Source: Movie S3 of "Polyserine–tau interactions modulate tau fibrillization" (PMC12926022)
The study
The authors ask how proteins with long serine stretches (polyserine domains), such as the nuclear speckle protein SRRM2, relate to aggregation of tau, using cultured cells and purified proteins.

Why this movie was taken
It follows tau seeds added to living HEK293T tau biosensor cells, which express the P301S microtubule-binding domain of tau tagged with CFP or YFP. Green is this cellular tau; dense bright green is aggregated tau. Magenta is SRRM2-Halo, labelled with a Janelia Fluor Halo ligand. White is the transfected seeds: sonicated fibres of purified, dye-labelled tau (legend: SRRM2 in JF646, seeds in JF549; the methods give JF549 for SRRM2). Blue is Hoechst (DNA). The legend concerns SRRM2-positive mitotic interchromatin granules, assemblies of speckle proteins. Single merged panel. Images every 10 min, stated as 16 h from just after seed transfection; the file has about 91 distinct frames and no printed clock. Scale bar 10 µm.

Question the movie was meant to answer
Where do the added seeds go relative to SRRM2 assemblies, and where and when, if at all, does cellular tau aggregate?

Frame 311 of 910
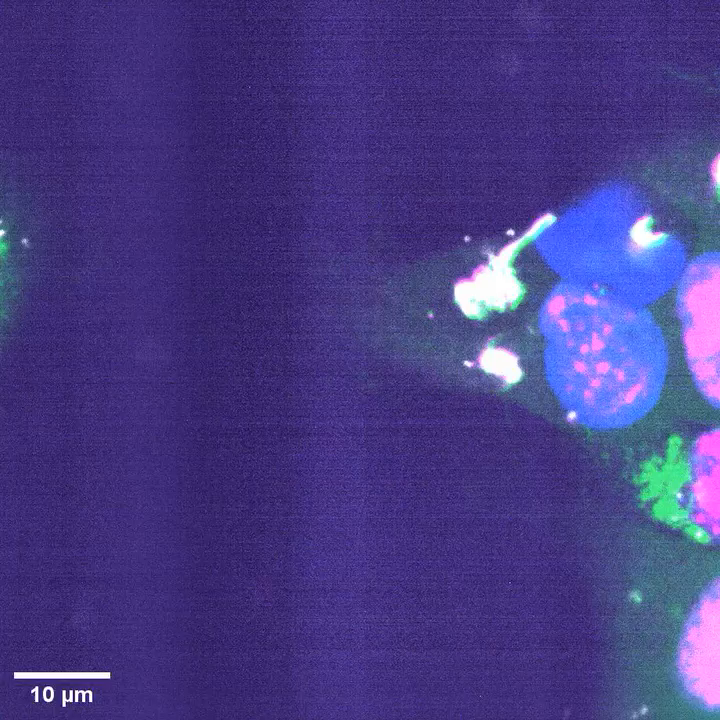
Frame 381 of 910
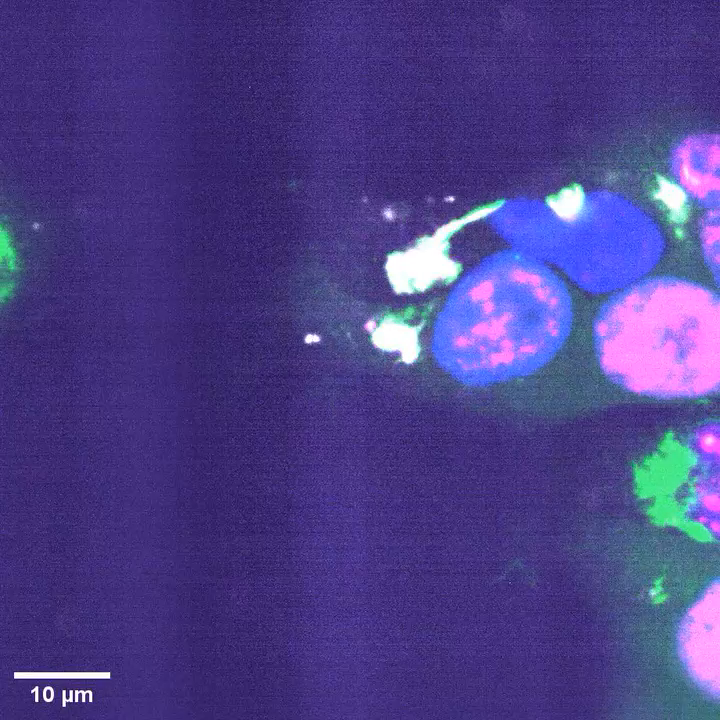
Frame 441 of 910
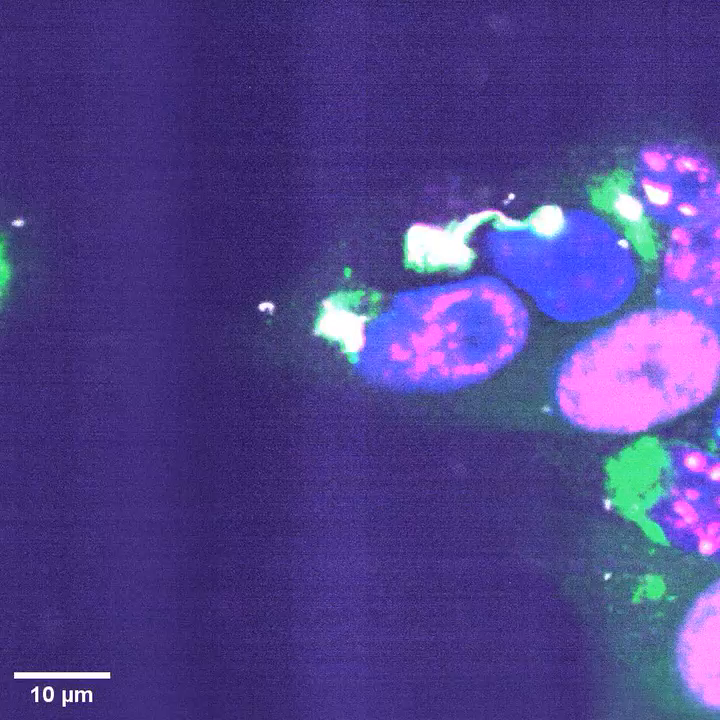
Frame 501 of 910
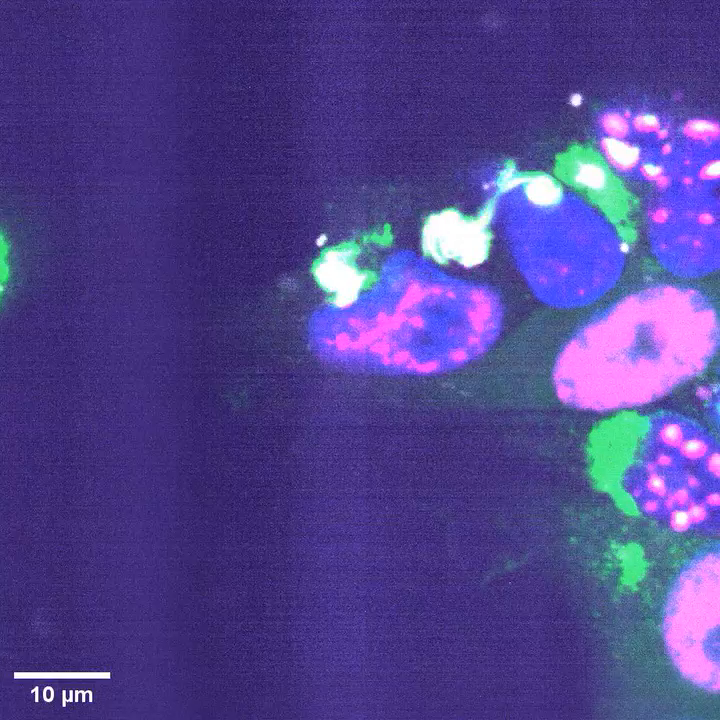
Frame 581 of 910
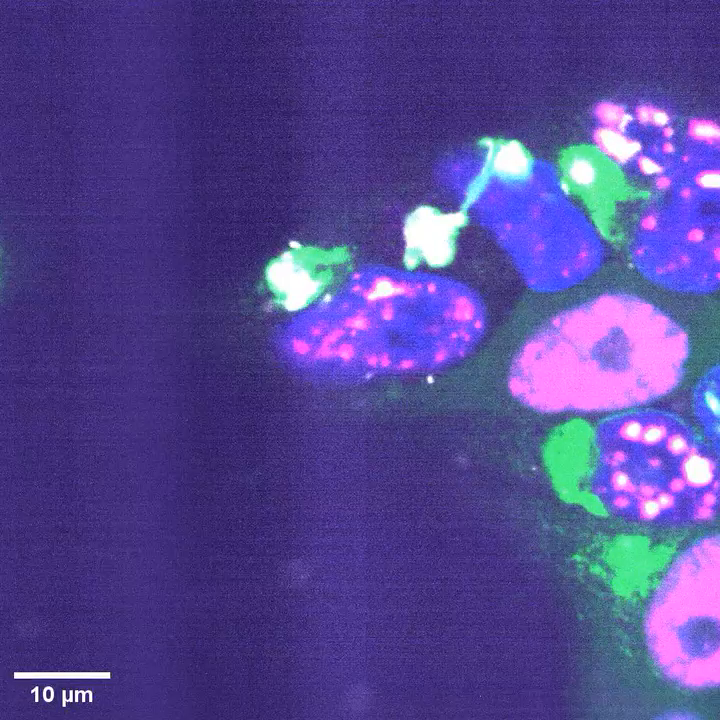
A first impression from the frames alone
The main aggregate may leave the nucleated cell: an abortive furrow puts granules in a DNA-free lobe, a tau strand bridges the two parts, and the mass ends up detached. Seen: at about 4 h 20 min a furrow leaves all visible DNA on one side and several SRRM2-tau granules on the other. A tau strand then joins the granule-derived mass to the nuclear edge until about 10 h. The mass later rounds up in dark space, with no tau-bearing cytoplasm visible around it, while the nucleus regains SRRM2 specks. Inference: the mass may lie in an anucleate cytoplast or a thin process. If so, the strand would have spanned a bridge, and its loss would resemble abscission or rupture. This would be aggregate removal by failed, asymmetric division, without degradation. Alternatives: the furrow regressed and the mass lies in thin cytoplasm invisible because soluble tau is depleted.

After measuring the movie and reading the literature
Failed division displaces tau mass; detachment not shown
In one cell carrying many tau clumps, division starts but all visible DNA stays on one side; the tau mass on the other side later loses its visible strand to the nucleus, but dim signal still spans the gap, so the movie does not show the mass leaving the cell.

The deciding test, whether membrane separates the mass from the nucleated cell, cannot be run: there is no membrane marker, z-stack or photobleaching. Everything below is one event in one cell.

Seen: the upper cell enters mitosis with tau growing on several SRRM2 granules. At about 4 h 20 min a furrow cuts beside the chromosomes, leaving all visible Hoechst on the right and granules and tau in a DNA-free lobe on the left. No two chromosome sets separate in the 10-min frames; one nucleus re-forms and later looks bilobed. A tau strand joins the mass to a cap on the nucleus, lies in a nuclear groove by about 9 h 20 min, and parts from the mass at about 10 h 10-20 min. This much of the first report is right.

Not confirmed: that the mass ends with no tau-bearing cytoplasm around it. After subtracting the background stripes, a ring round the mass stays 12-18 counts above cell-free field at frames 561-811. After strand loss, signal above background joins mass and nucleus in 16 of 16 sampled frames: at least 16 counts to frame 781 and about 8-15 later, against zero toward empty field. Controls behave: two cells across a gap about 0, a bright aggregate across open field about 1, inside one cell 61-64. The late signal is directional, so glare is not the whole cause.

Against my reading: the link weakens with time; the DNA-free lobe fell from 63 to 15 counts and looked dimmer than the nucleated part, as a separate compartment might; a rough rim trace did not show equal levels; at 741-771 the signal is raised on all sides. Touching compartments would also look joined.

The simplest account, at about 60%, is a failed division whose furrow regressed, then displacement of the mass in thin, depleted cytoplasm. Regression is inferred, and the cause of failure is untested. A touching cytoplast or transfer to the lower-left neighbour remains possible. No midbody or abscission was imaged.

None of the 4 other movies opened shows such an event, but only one granule-bearing mitosis was followed closely and no comparable aggregate-loaded mitosis was seen. Fig. S3A includes this mass and strand at 5:10 but analyses the lower cell; the passages read do not discuss the division. The nearest paper opened reports delayed or failed mitosis in cells with multiple polyglutamine inclusions. What is left as new is a single tau example; removal of aggregate by division is not supported.

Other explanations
1. Anucleate cytoplast touching the nucleated cell: about 18%. For: clear furrow with no DNA in the lobe (261-271); lobe dimmer than the nucleated part; link weakens; mass ends about 150 px (about 16 µm) from its nucleus. Against: no gap in 16 of 16 frames; indentation vanishes. Not excluded.
2. Mass in, or captured by, the lower-left neighbour: about 12%. For: it sits between the two nuclei and dim signal also continues westward. Cannot be settled.
3. Second chromatid set out of focus, near-normal division: about 7%. For: fainter second nuclear lobe from about 521; single plane. Against: that lobe adjoins the main nucleus, and no Hoechst appears in the mass-bearing lobe.
4. Free extracellular mass: about 3%. Against: signal around it, absent in cell-free controls.
Artefact: glare from the saturated mass may add near its edge. Against it as the whole cause: late signal is directional; the all-round signal at 741-771 does not discriminate.

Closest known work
Nearest: PMC1750924 (passages opened), polyglutamine inclusions in O23 and HEK293 cells. Single aggresomes allow normal mitosis with inheritance by one daughter; scattered multiple inclusions delay completion of mitosis (about 550 min) or it fails completely, and a rare anaphase cell had a disorganised midbody. Same: a cell with many aggregates fails to divide. Left as new: one tau and SRRM2-granule example, without long arrest (about 1 h), with a furrow beside the DNA and a strand along the nucleus.
PMC12934672 (passages opened): same laboratory; biosensor cells with cytoplasmic tau aggregates divide into two daughters that form nuclear aggregates. Differs: division completes.
PMC9934293 (passages opened): SRRM2 granules as sites of tau growth; no detachment in passages read.
PMC12143881 (not opened, abstract): aggregates cleared during mitosis, not put into a DNA-free lobe.
Searches 34-36 found nothing closer.

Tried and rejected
Connectivity run 1 was invalid because the start point fell outside the corridor; repeated in a check. The two-cell and same-cell controls in a check used wrong coordinates; correct ones are in a check. The rim trace was poorly placed and wide-ranging; it does not support equal lobe and rim signal and leans, if anything, against continuity. Isolated seeds as a glare control lay on varying cytoplasm. The mass track sometimes jumps to the neighbouring clump or includes the strand before about 491, so only frames from 561 are used. Hoechst integral is saturated and qualitative.

